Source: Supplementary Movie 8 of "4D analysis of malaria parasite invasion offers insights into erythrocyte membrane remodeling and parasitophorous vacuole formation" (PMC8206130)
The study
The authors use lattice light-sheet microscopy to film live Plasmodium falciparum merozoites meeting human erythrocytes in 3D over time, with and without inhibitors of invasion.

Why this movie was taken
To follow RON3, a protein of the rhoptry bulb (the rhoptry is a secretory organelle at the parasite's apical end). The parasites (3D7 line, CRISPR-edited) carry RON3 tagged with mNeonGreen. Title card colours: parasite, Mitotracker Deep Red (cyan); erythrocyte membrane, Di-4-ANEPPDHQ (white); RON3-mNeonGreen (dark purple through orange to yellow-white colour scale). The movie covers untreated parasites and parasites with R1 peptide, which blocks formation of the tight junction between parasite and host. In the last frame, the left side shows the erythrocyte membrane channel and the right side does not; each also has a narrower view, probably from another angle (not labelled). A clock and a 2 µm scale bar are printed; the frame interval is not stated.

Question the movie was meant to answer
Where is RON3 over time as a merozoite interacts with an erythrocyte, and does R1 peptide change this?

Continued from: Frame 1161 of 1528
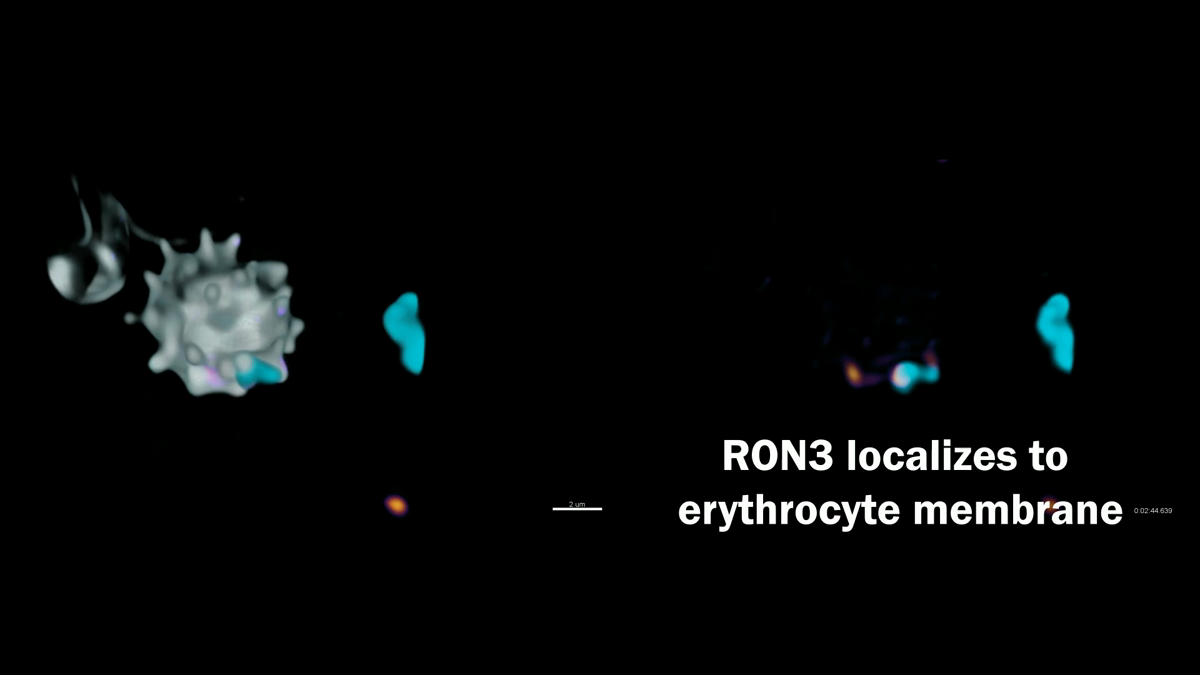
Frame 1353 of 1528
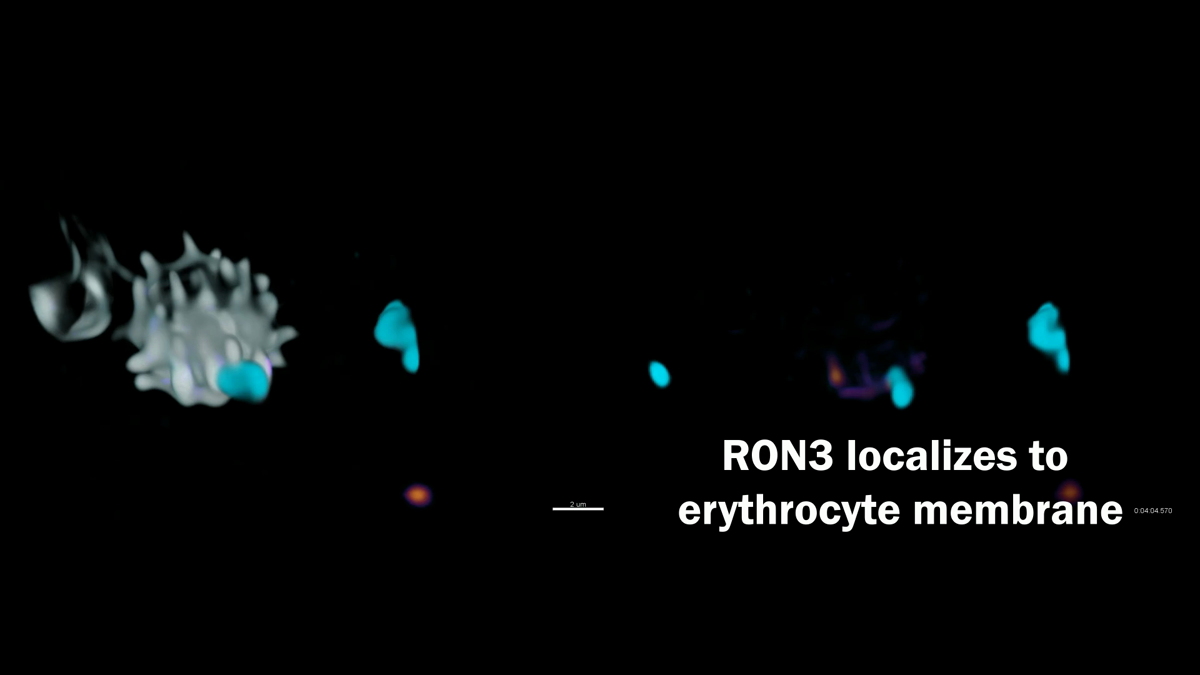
The released RON3 stays with the host for another 80 s while the R1-treated parasite remains stuck outside. The main patch and the thin band beside the contact persist until 4:04. The patch flickers between volumes and fades slowly, but RON3 summed over the contact region shows no steady fall, and a fixed RON3 speck away from the cells keeps its brightness, so spreading or turning is likelier than bleaching. From about 3:15 the band branches at times, and faint RON3 tints nearby spikes. This favours protein held in or against the erythrocyte membrane, moving with it as it deforms, although protein just beneath would look similar.

The parasite repeatedly changes pose at the same site without a RON3 shell, so adhesion outlasts bulb discharge but entry does not follow. A small RON3 remnant shows on it in many volumes, for instance at its host-facing side at 2:52, and comes and goes as it turns. Its MitoTracker signal is mostly one curved body from 3:15, fitting a single merozoite.

Echinocytosis deepens: the host's central dimple fades and its blunt projections become longer, slimmer spikes. This fits continuing outer-leaflet expansion or ion and water imbalance, with no recovery yet.

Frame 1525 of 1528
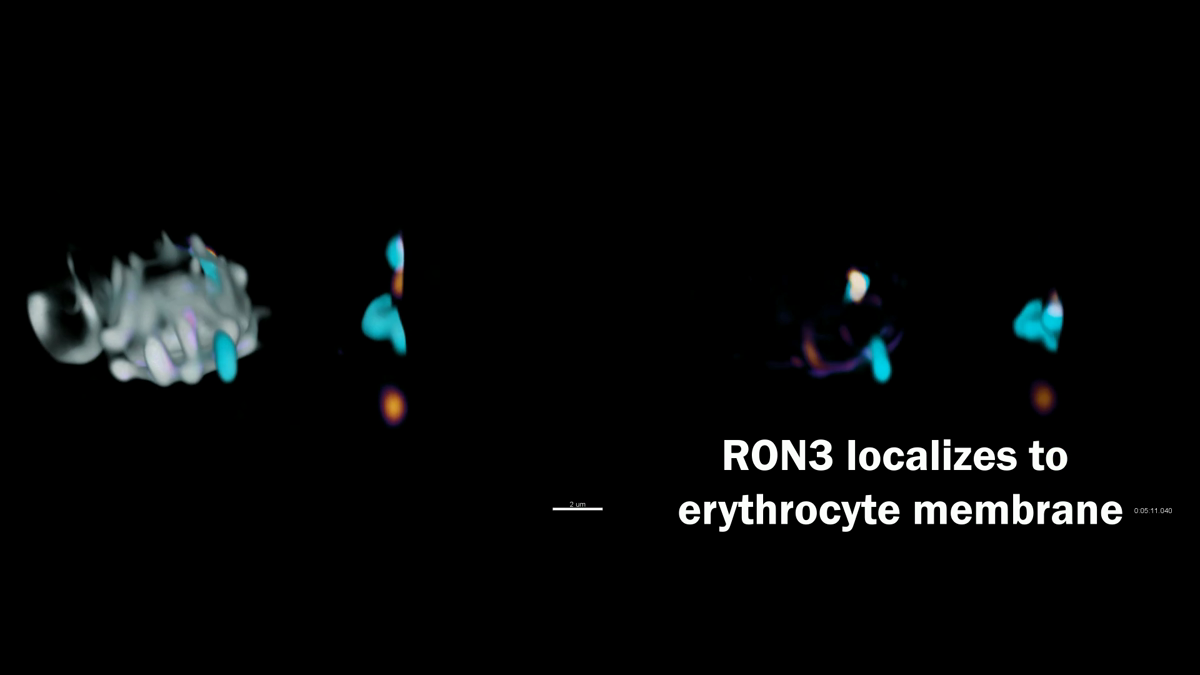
The released RON3 remains with the host to the end of the sequence, more than three minutes after discharge, while the R1-treated parasite stays attached outside. The main patch and curved band beside the contact persist to 5:11, and a side branch and faint RON3 run along nearby spikes. The patch still flickers but has roughly levelled off, and RON3 summed around the contact does not decline, so it is being rearranged with the membrane rather than lost. The attached parasite's MitoTracker signal changes from rounded to elongated, with a small RON3 remnant in some volumes and no shell.

Another merozoite reaches the host's far shoulder by about 4:53–4:58 and moves over or behind it until 5:11, its RON3 still bright and compact. That again argues that the first parasite lost RON3 by secretion, not bleaching, and that discharge needs more than R1, time or a touch.

The host stays spiny without clear recovery, while its partly visible neighbour stays smooth, favouring a parasite-triggered response over general dye or light stress. Together, the sequences suggest that R1 does not prevent bulb secretion, but leaves RON3 at the host surface instead of around an internalised parasite.

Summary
A merozoite stores RON3 in its rhoptry bulb, and in other work it releases rhoptry contents while attaching to an erythrocyte, forming an AMA1–RON2 junction and entering. In the untreated sequence, RON3 lay in compact spots at the erythrocyte at 1:10. By 1:16 one spot was wrapped by infolding host membrane, and by 1:23 RON3 was spreading around a parasite inside. A second internal parasite showed RON3 by 2:20, and by 3:31 a thin RON3 shell surrounded each, persisting to 6:43. The host formed small projections by 5:39.

With R1 peptide, merozoites began with full stores (0.6 s). One kept its site on an erythrocyte past one minute, apparently holding a membrane strand between about 12 and 20 s, with compact RON3. Another loaded merozoite overlapped it at 1:10–1:13, and one remained from 1:19. Between 1:22 and 1:48 that parasite lost most of its RON3 while RON3 appeared on the host. By 2:44 RON3 formed a patch and band there, lasting to 5:11. The parasite apparently never entered. The erythrocyte sprouted projections by about 1:54, was spiny by 2:27 and did not clearly recover.

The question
The movie answers this partly. Without R1, RON3 moves from compact stores to shells around internalised parasites, starting within about 13 s during entry (frame 385, persisting through 565). With R1, it leaves a merozoite that stays outside and ends up in deposits at the erythrocyte, with no shell (stores in frames 633–969, loss by 1157, deposits in 1161–1525). R1 therefore changes RON3's destination more than its ability to be secreted, suggesting that discharge does not need the junction. This agrees with other work in which AMA1–RON2 blocking peptides still allow rhoptry secretion and echinocytosis (PMC11441699).

The limits are one clear R1 event, uncertain identity of the discharging parasite, different views for the two conditions, and a tilting view between about 19 and 41 s that makes early host shape hard to read. Resolution cannot separate vacuole membrane from parasite surface, or erythrocyte membrane from the space just beneath it.

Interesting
1. RON3 stayed in a patch and branching band rather than spreading evenly, without clear loss. RON3 has predicted membrane-spanning segments and a fragment binds erythrocytes (PMC4295329), so it may be held in secreted membrane or clustered at the host surface. I am moderately sure of the pattern and unsure of the cause. Photobleaching recovery and immuno-electron microscopy would test mobility and location.

2. Contact alone did not empty the bulb: one merozoite kept its store for over a minute of mostly side-on attachment, and another touching the host at 5:11 was still loaded. Release came while RON3 pointed at the host, so discharge may need apical contact more than time. If the newcomer discharged, it did so within about 40 s of arriving. Confidence is low with one event. Tracking identity, apical angle and RON3 loss across many parasites, with a calcium reporter, would test this.

3. The host became spiny about half a minute after RON3 first appeared on it, while a partly visible neighbour stayed smooth. In the paper's R1 movie with a calcium dye (Supplementary Movie 5), erythrocytes with parasites stuck outside also turn spiny, about a minute after a calcium flux at one contact. Secreted material or ion flux may therefore trigger echinocytosis without entry. The timing is fairly clear, but causation is not. Imaging erythrocyte calcium alongside RON3, and repeating with merozoites blocked in rhoptry secretion, would test it.

